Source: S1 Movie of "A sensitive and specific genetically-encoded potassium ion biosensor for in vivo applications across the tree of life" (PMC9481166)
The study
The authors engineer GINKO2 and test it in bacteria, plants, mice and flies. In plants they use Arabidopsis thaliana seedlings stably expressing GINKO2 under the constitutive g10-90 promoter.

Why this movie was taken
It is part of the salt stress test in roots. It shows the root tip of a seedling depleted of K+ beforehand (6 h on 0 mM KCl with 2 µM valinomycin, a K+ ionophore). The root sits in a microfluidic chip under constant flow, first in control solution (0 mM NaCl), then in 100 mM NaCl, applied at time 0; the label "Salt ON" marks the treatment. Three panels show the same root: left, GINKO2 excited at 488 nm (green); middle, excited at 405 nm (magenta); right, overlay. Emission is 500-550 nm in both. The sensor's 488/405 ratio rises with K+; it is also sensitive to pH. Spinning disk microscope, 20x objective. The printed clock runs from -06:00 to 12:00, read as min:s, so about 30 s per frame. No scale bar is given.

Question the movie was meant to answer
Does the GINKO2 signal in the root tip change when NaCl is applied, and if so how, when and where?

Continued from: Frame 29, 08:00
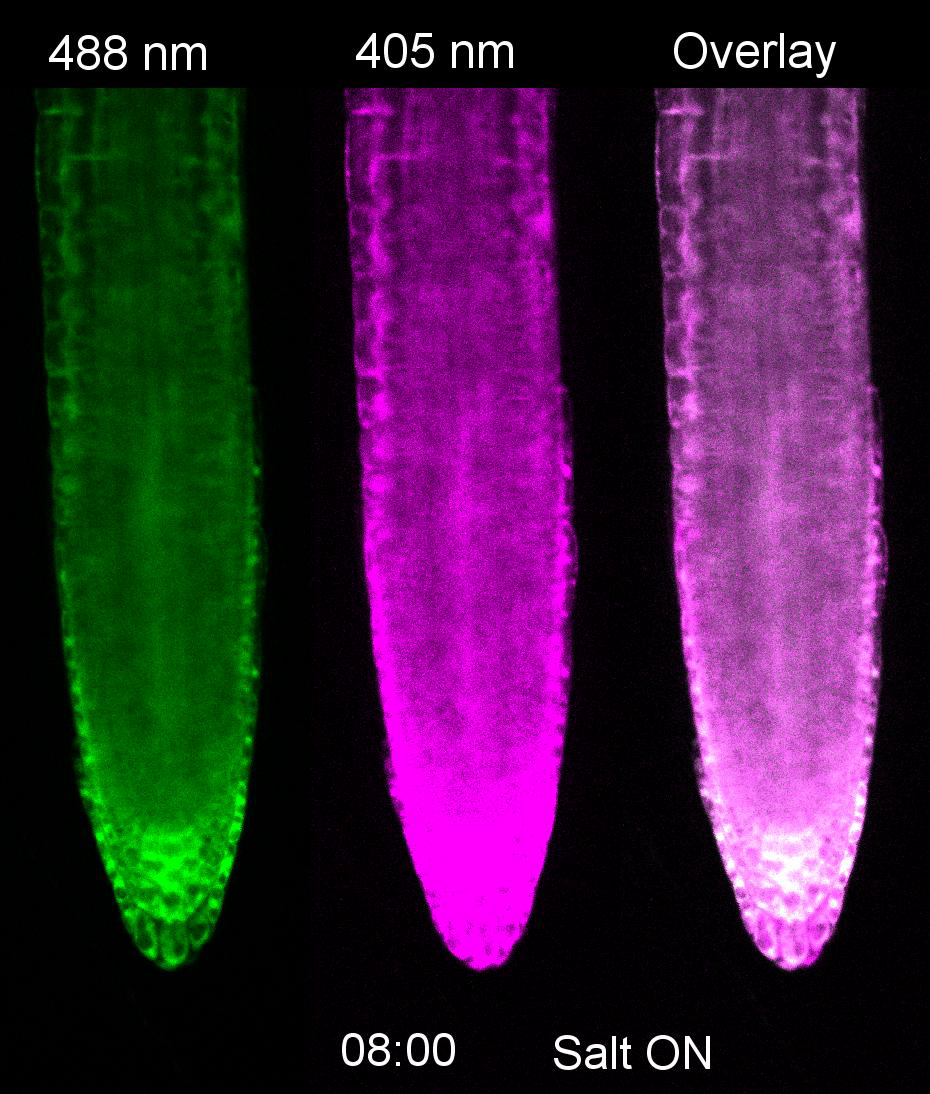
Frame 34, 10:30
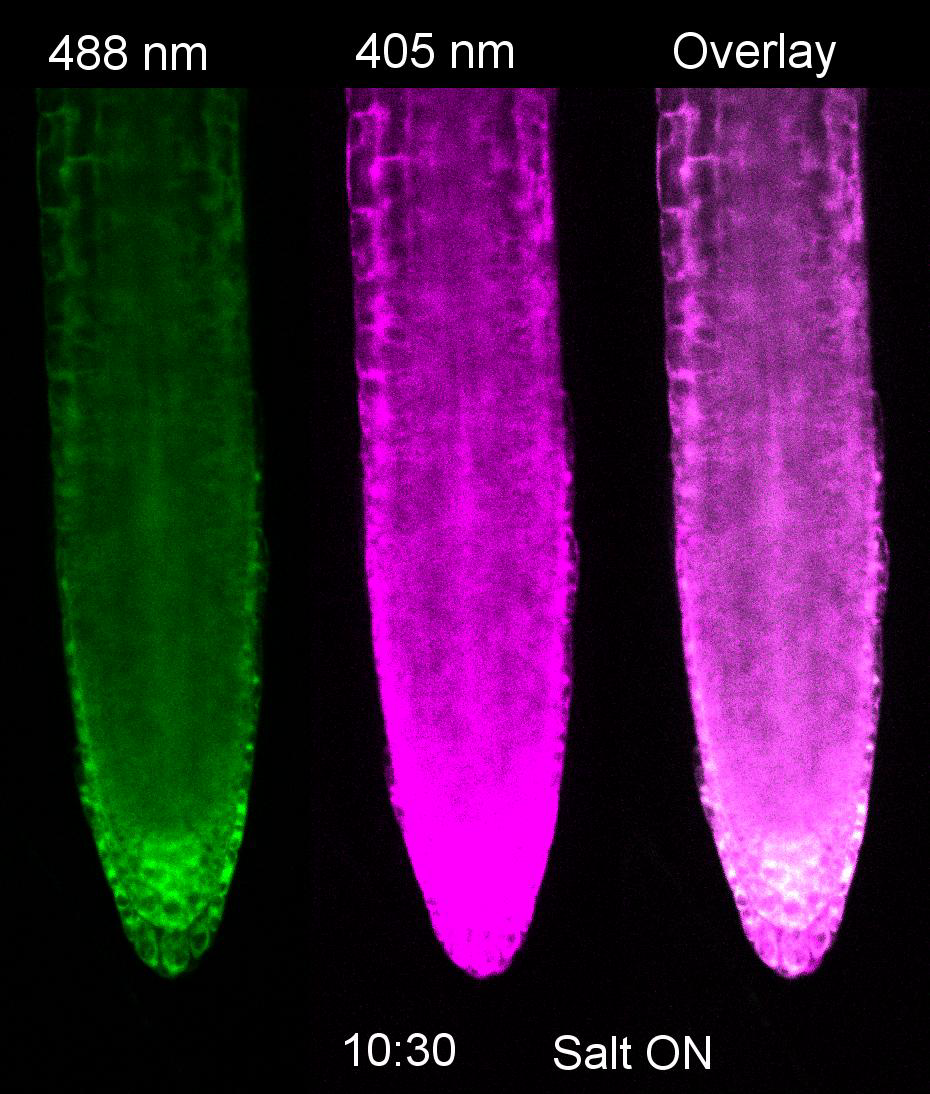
The root has still not restored its K+ balance ten minutes into salt: GINKO2's 488/405 ratio drops by roughly another quarter in the meristem, stele and older outer tissues, with no recovery. The 405 signal rises again as 488 weakens. The columella's 488 signal also fades and its overlay loses whiteness, supporting its part in the response, although saturated 405 prevents judging its rate. Efflux probably still exceeds any resupply from vacuoles, but persistent acidification would look similar.

The tip creeps forward by about another 1%. The older epidermal cross-walls move about a quarter to a third as far, and the lateral root cap's movement rises from about half that of the tip at its shootward end to nearly the same beside the cap. This graded motion strengthens the case for slow re-extension within the view rather than drift, and it is spread along the meristem as well as the older tissue. Cells may be regaining some turgor by taking up Na+ and Cl- as osmolytes, which would allow water to return while K+ stays low. Slow focal change keeps this tentative, and sharper epidermal and cortical outlines probably reflect it too.

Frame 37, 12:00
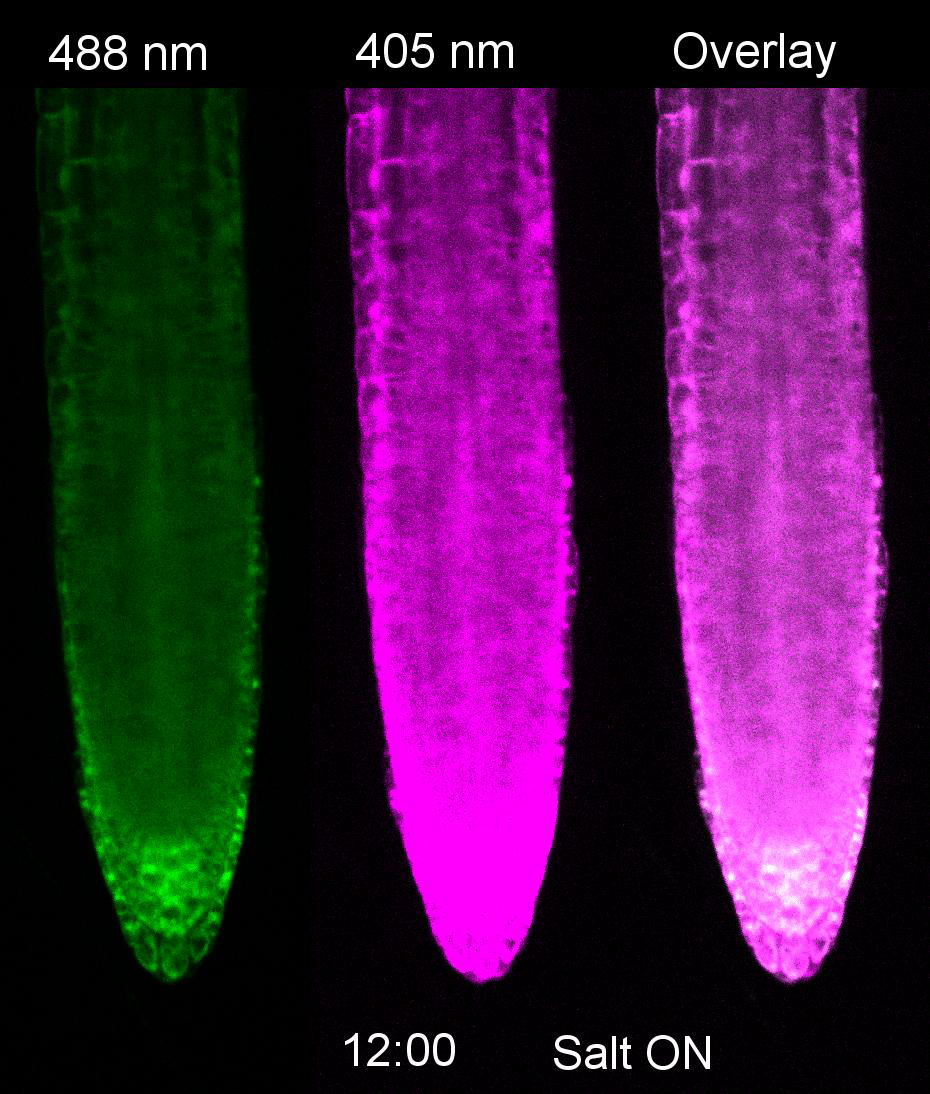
The root ends the recording still in its salt-stressed state, with GINKO2's 488/405 ratio still falling and no recovery after 12 minutes. In the last minute and a half it drops by more than a tenth in the meristem, stele and older tissue, leaving them at less than a quarter of their pre-salt ratio. By now 405 gains little in the meristem and stele while 488 keeps weakening. Cytosolic K+ is therefore probably still falling, but sustained acidification could contribute; a pH sensor or a K+-insensitive version would separate them. The columella stays brighter than its surroundings at 488 but fades a little further, while its saturated 405 leaves the size of its response uncertain.

The tip creeps on by roughly 0.5%, and movement again tapers toward the oldest epidermal cross-walls. This fits slow re-extension, perhaps with partial turgor recovery: since the shortest point, the visible root has regained roughly 40% of the length it lost, though focus still shifts.

Overall, the root shortens within about a minute, then the ratio drop spreads from lateral root cap, cap apex and flanks to meristem, stele and older tissue over several minutes. Water loss is thus fast, while the ionic response is slower, moves inward and persists.

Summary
Root cells hold K+ in the cytosol using the voltage set by H+ pumps; Na+ entry generally depolarises them and favours K+ loss, while salt also draws out water osmotically. From -06:00 to 00:00 this K+-depleted root kept a nearly steady GINKO2 ratio while its tip advanced, probably by growth. By 00:30 the tip recoiled and the tissue in view shortened by about 4–5%, continuing until about 01:00, as expected from turgor loss. The interior's 488/405 ratio first rose by about 15%, for one and a half to two minutes. The ratio fell first in outer lateral root cap cells (00:30), then at the cap apex (01:00) and on the opposite flank beside the meristem (01:30). Meristem, stele and older tissue dropped below their pre-salt ratio by about 03:00 and reached half of it by 05:30–06:00. The 405 signal rose as 488 fell, and by 12:00 these tissues were below a quarter of baseline, still falling. Cytosolic K+ probably declined, with acidification a possible contributor. From about 05:30 the tip crept forward, regaining roughly 40% of the lost length, perhaps through partial turgor recovery, and cell outlines stayed largely intact.

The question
Yes, the GINKO2 signal changes: after a brief rise in the interior, its 488/405 ratio falls strongly after NaCl, from a nearly flat baseline. The fall starts within about a minute in outer cap cells and reaches the whole visible root by about three minutes, deepening until the end. Frames -06:00 and -01:00 show the baseline, 03:00 the flank and cap response, and 08:00 and 12:00 the root-wide, persistent drop. The movie answers when and where clearly, except in the columella, where saturation hides the size and timing, and deep in the root, where scattered light may blur the order. It answers only partly whether K+ is the cause: pH also moves the sensor, no K+-insensitive or osmotic control is shown, and this is one pre-depleted root. Published pH responses to salt are mixed; one study found alkalinisation in the Arabidopsis meristem and elongation zone (PMC9960406), which would argue against acidification there.

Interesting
1. Flanks beside the meristem, sheathed by lateral root cap, lose over 40% of their ratio on the faster side by 03:00, while older epidermis in the transition zone, also at the surface, has lost only about 5% and halves near 06:00. Cell type therefore matters as well as exposure. Age alone is not the rule: in the companion movie of a mature root, outer tissue falls well before the stele. Moderately sure; uneven flow could contribute. Test with a tracer dye in the salt and with *gork* or vacuolar-channel mutants.

2. Shrinkage largely ends before the wide ratio fall, and slow re-extension begins while the ratio still drops. It spreads along meristem and older tissue, as the shrinkage did, whereas pre-salt elongation lay mostly in the older part, so it looks more like re-swelling than resumed growth. Na+ and Cl- may restore turgor. Sure of the order, less of re-extension because focus shifts. Test with iso-osmotic sorbitol and cell tracking in 3D.

3. The whole interior turns 488-weighted at 00:30, before falling. The stele of the mature root in the companion movie also rises briefly, so motion or focus alone is unlikely. Water loss could briefly concentrate K+, or pH could rise. Moderately sure of the rise, unsure of its cause. Test with faster imaging, a pH sensor and a K+-insensitive GINKO2.

